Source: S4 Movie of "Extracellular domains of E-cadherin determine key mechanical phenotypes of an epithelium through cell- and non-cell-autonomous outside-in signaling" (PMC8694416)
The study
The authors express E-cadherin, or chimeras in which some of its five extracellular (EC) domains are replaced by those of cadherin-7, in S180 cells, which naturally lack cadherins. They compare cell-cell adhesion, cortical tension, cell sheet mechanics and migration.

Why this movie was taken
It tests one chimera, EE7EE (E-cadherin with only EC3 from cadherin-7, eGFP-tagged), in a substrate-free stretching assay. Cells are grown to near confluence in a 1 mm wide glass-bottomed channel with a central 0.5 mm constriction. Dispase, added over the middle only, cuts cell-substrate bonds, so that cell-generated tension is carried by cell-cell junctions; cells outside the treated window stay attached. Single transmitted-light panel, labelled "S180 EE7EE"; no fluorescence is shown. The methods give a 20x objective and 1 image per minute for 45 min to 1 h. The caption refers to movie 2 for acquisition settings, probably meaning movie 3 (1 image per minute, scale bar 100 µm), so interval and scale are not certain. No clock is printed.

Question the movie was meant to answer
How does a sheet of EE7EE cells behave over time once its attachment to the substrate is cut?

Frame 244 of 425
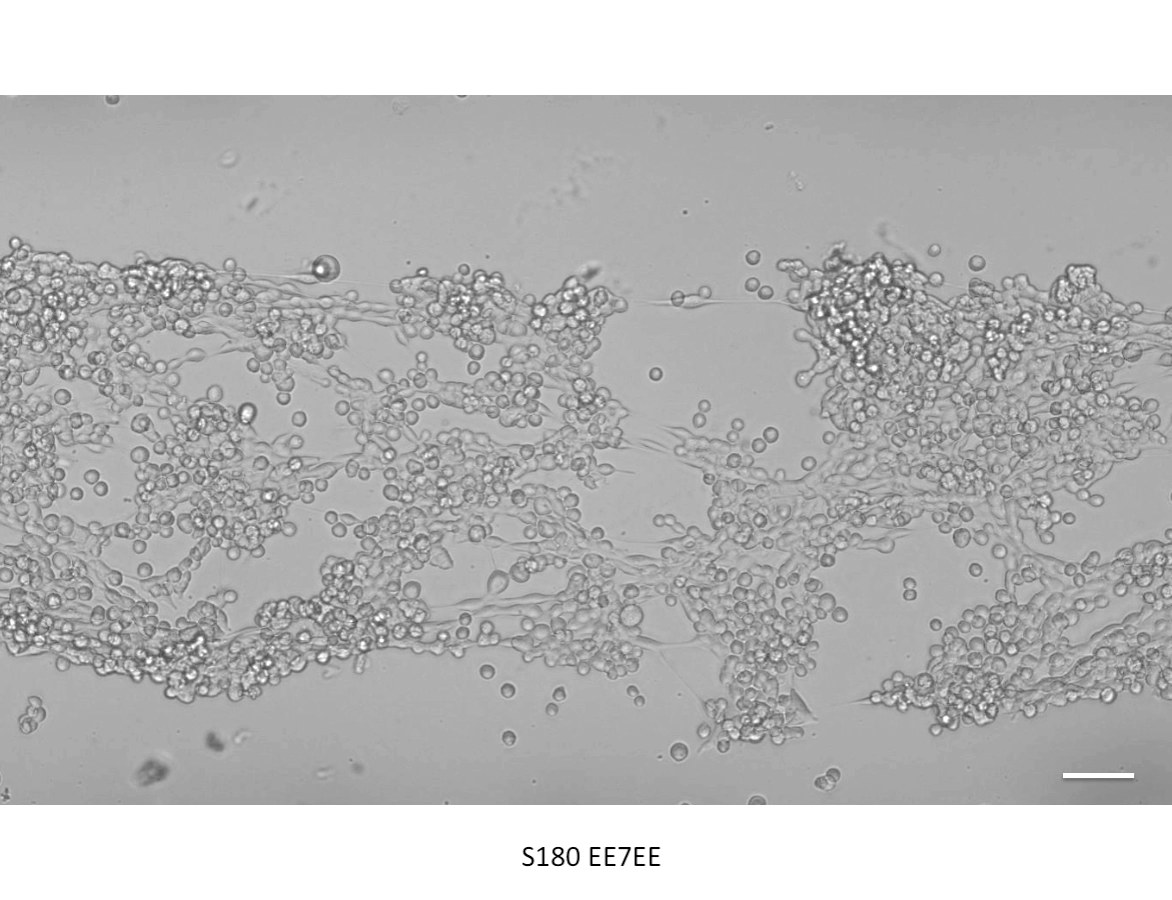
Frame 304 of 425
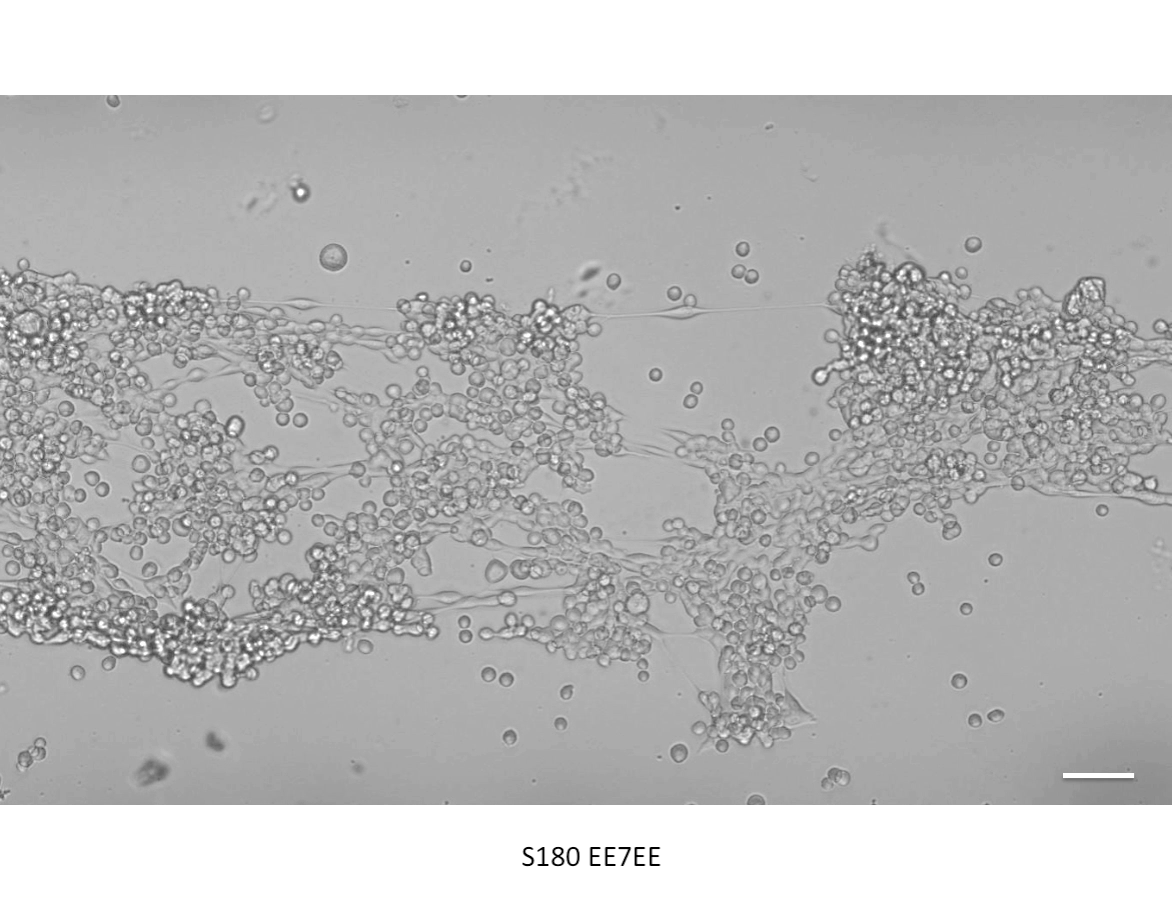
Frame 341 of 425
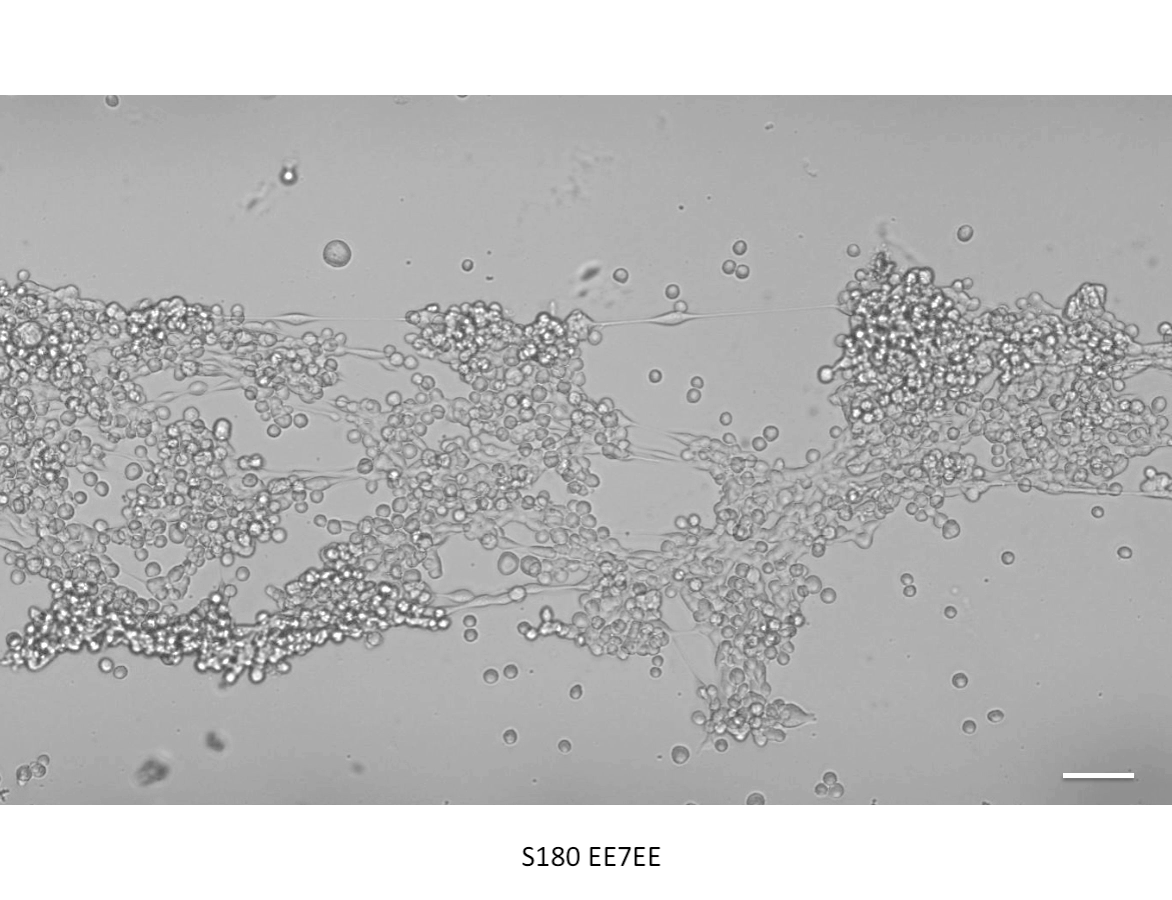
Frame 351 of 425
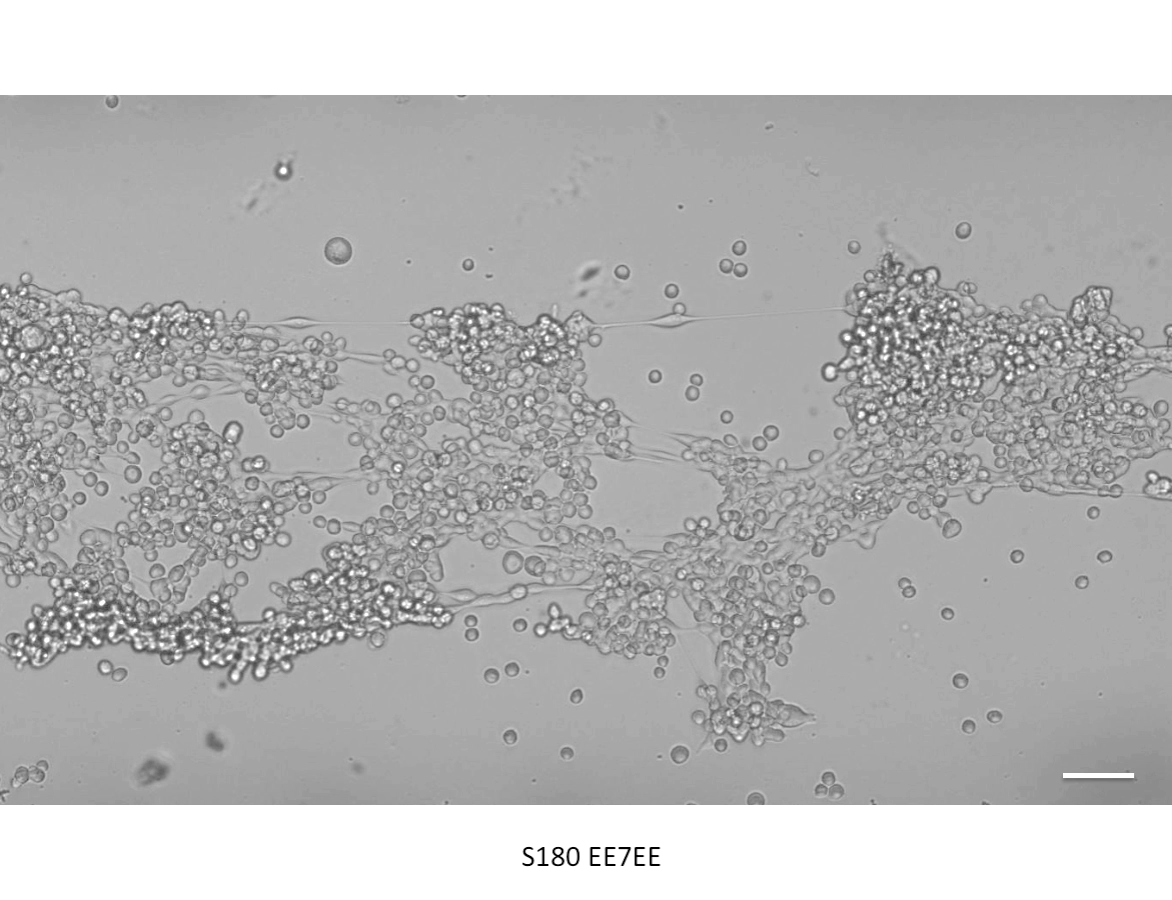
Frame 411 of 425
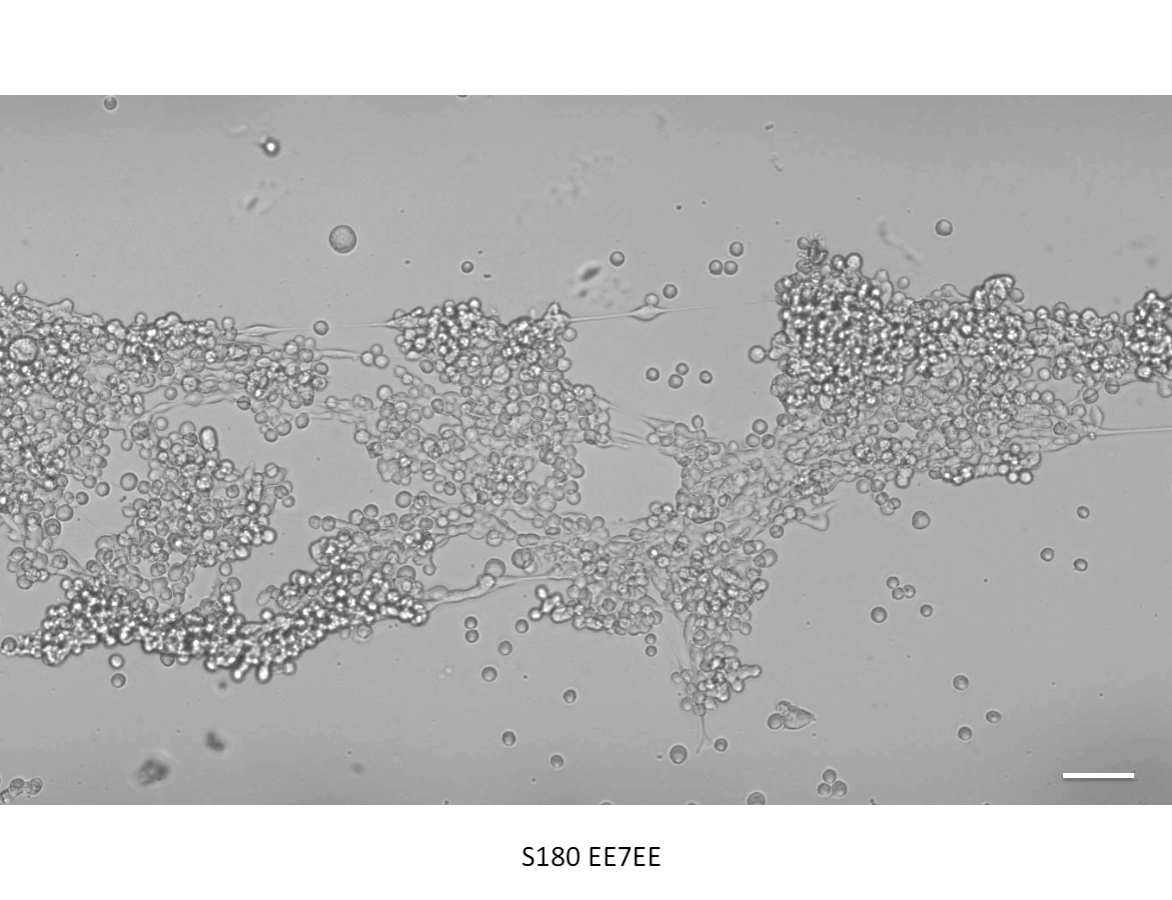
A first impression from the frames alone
Single spindle cells strung on straight fibres outlast much thicker cell bands. Seen: at two places along the upper border a straight fine fibre carries one or a few spindle cells like beads. The left fibre is visible from about frame 206 to 218, before the nearby upper break, and persists to the end. The spindle cells stay elongated while their neighbours round up, and the left one shifts toward the left knob late on (about frames 363 to 411). Inference: the fibres may be long cell processes, so that one cell carries load in series, or a residual matrix cable that cells sit on. The second case matters because dispase should cut fibronectin, and it would mean part of the sheet's apparent cohesion is not EE7EE at all. The notes discuss the right thread, but not the matching second fibre or its presence before the break.

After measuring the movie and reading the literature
Single stretched cells bridge the torn sheet's edge
When one weakly cohesive cell sheet was freed from its dish and tore, two single cells stayed strung between clumps on hair-thin threads that are most likely their own drawn-out processes, which the authors already describe in the movie legend as membrane tethers.

What the fine threads are made of, and what load they carry, cannot be tested in this movie: nothing is stained, cut or digested further. What can be said is for two threads in one sheet.

Both are real. Each joins two clumps at the upper border and carries one spindle-shaped cell. The right thread stands 2.6-4.5 grey levels above its surroundings to frame 387, against 0.5-1.1 in empty background, and is straight to a median 0.2-0.4 px over frames 256-364; the straightness fit fails later and in half of the left-thread frames. Debris moves by only 3-10 px, so drift is not the cause.

Much of the first account needs narrowing. The left thread starts at about 111-136, not 206-218, when an ordinary tapered edge cell becomes free with a fine process at each pole. Its body moves left from x~354 at 136 to 328 at 207, pauses near 300, and reaches 262 at 424, so the shift is not only late. Outlasting a thicker band is true for one of two: the right thread remained when a multicellular band tore between 219 and 231, while the left had multicellular strands beside it until about 339. At the lower border a thicker strand with about three bodies also lasts to the end. Survival here is therefore not evidence of strength.

The best reading is that each thread is a drawn-out process of one cell (about 75%). Threads leave tapered poles; the right one appears as the sheet tears, grows from about 160 to 245 px and shortens to about 200 px without visible sagging (lengths by eye), while its body contracts from 55 to 35 px. The left body shows no such contraction, its travel between nearly fixed ends would also fit sliding on a cable, and the lengths are great for one cell. A hidden matrix strand or two joined processes are not excluded.

The other stretch movies give no test. E-cad and K14E sheets do not break. 77EEE snaps, but at its scale a thread of this contrast would be lost in the background.

The paper already reports the finding. The S4 legend says 'long membrane tethers in some cells', 'rounded in the middle, indicative of higher cortical tension', and the Results describe clumps 'with tethers in between'. EE7EE cortical tension is about threefold that of parental S180. E-cadherin-anchored tethers from single cells that lengthen and shorten are known in 4T1 cells. Only timing and a few lengths are added, so interest is low.

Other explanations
1. Residual matrix cable with cells sitting on it, or a matrix strand along a process. For: straight, very long; left body moves relative to its ends; a round cell rides on the left thread. Against: threads leave tapered poles and no cable is seen in frames 1-111, but a hair-thin cable inside the sheet would not be visible, so this is weak; dispase is present. Not excluded; about 10%.
2. Processes of two cells joined end to end. For: clumps also send out cones towards the thread (right thread's right end at 244-256; left thread's right end at 375-424). Against: only one body lies on the free part of each thread. About 15%.
3. Optical, drift or display artefact. Against: signal above background on the right thread, nearly static debris, and 15 or more separate images. Under 1%.
'Outlasting' as strength is not shown: no force is measured, the right survivor is chosen after the tear, the left one was shielded by parallel strands, and a multicellular lower strand also lasted.

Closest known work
Nearest: the source itself, PMC8694416 (opened), with the same cells, same threads and an explanation. Left as new: only onset at frames 111-136, the left body's travel, and the right thread's length change.
PMC5862898 (opened): 4T1 cells linked by membrane tethers ~20 to more than 100 um long, each from one cell and anchored by E-cadherin and beta-catenin adhesions, extending and shortening, containing actin, microtubules and vimentin. Same kind of structure; differs in arising from migration on a substrate.
PMC11525174 (opened): suspended monolayers crack mostly at free edges, where cells are very elongated, along cell-cell junctions. Differs in cell type and external stretch.
PMC10165398 (opened): enzymatically detached interphase cells round up by actomyosin and leave retraction fibres. Differs in being single cells on a substrate.

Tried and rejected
Template tracking of the left cell was captured by a large round cell drifting past at 219-231; later positions come from body segmentation and images. Left segmentation at 148 picked the round rider (x 284) and was discarded. Straightness fits failed in late right and 6 of 12 left frames. Using 77EEE as a negative control was tested and rejected: a thread of this contrast is not detectable there. My earlier statement that a third single-cell beaded strand forms at the lower border was wrong: close up it is thicker and carries about three bodies. Body position along the fibre does not separate cable from process, because a process paid out on one side and taken up on the other gives the same result.

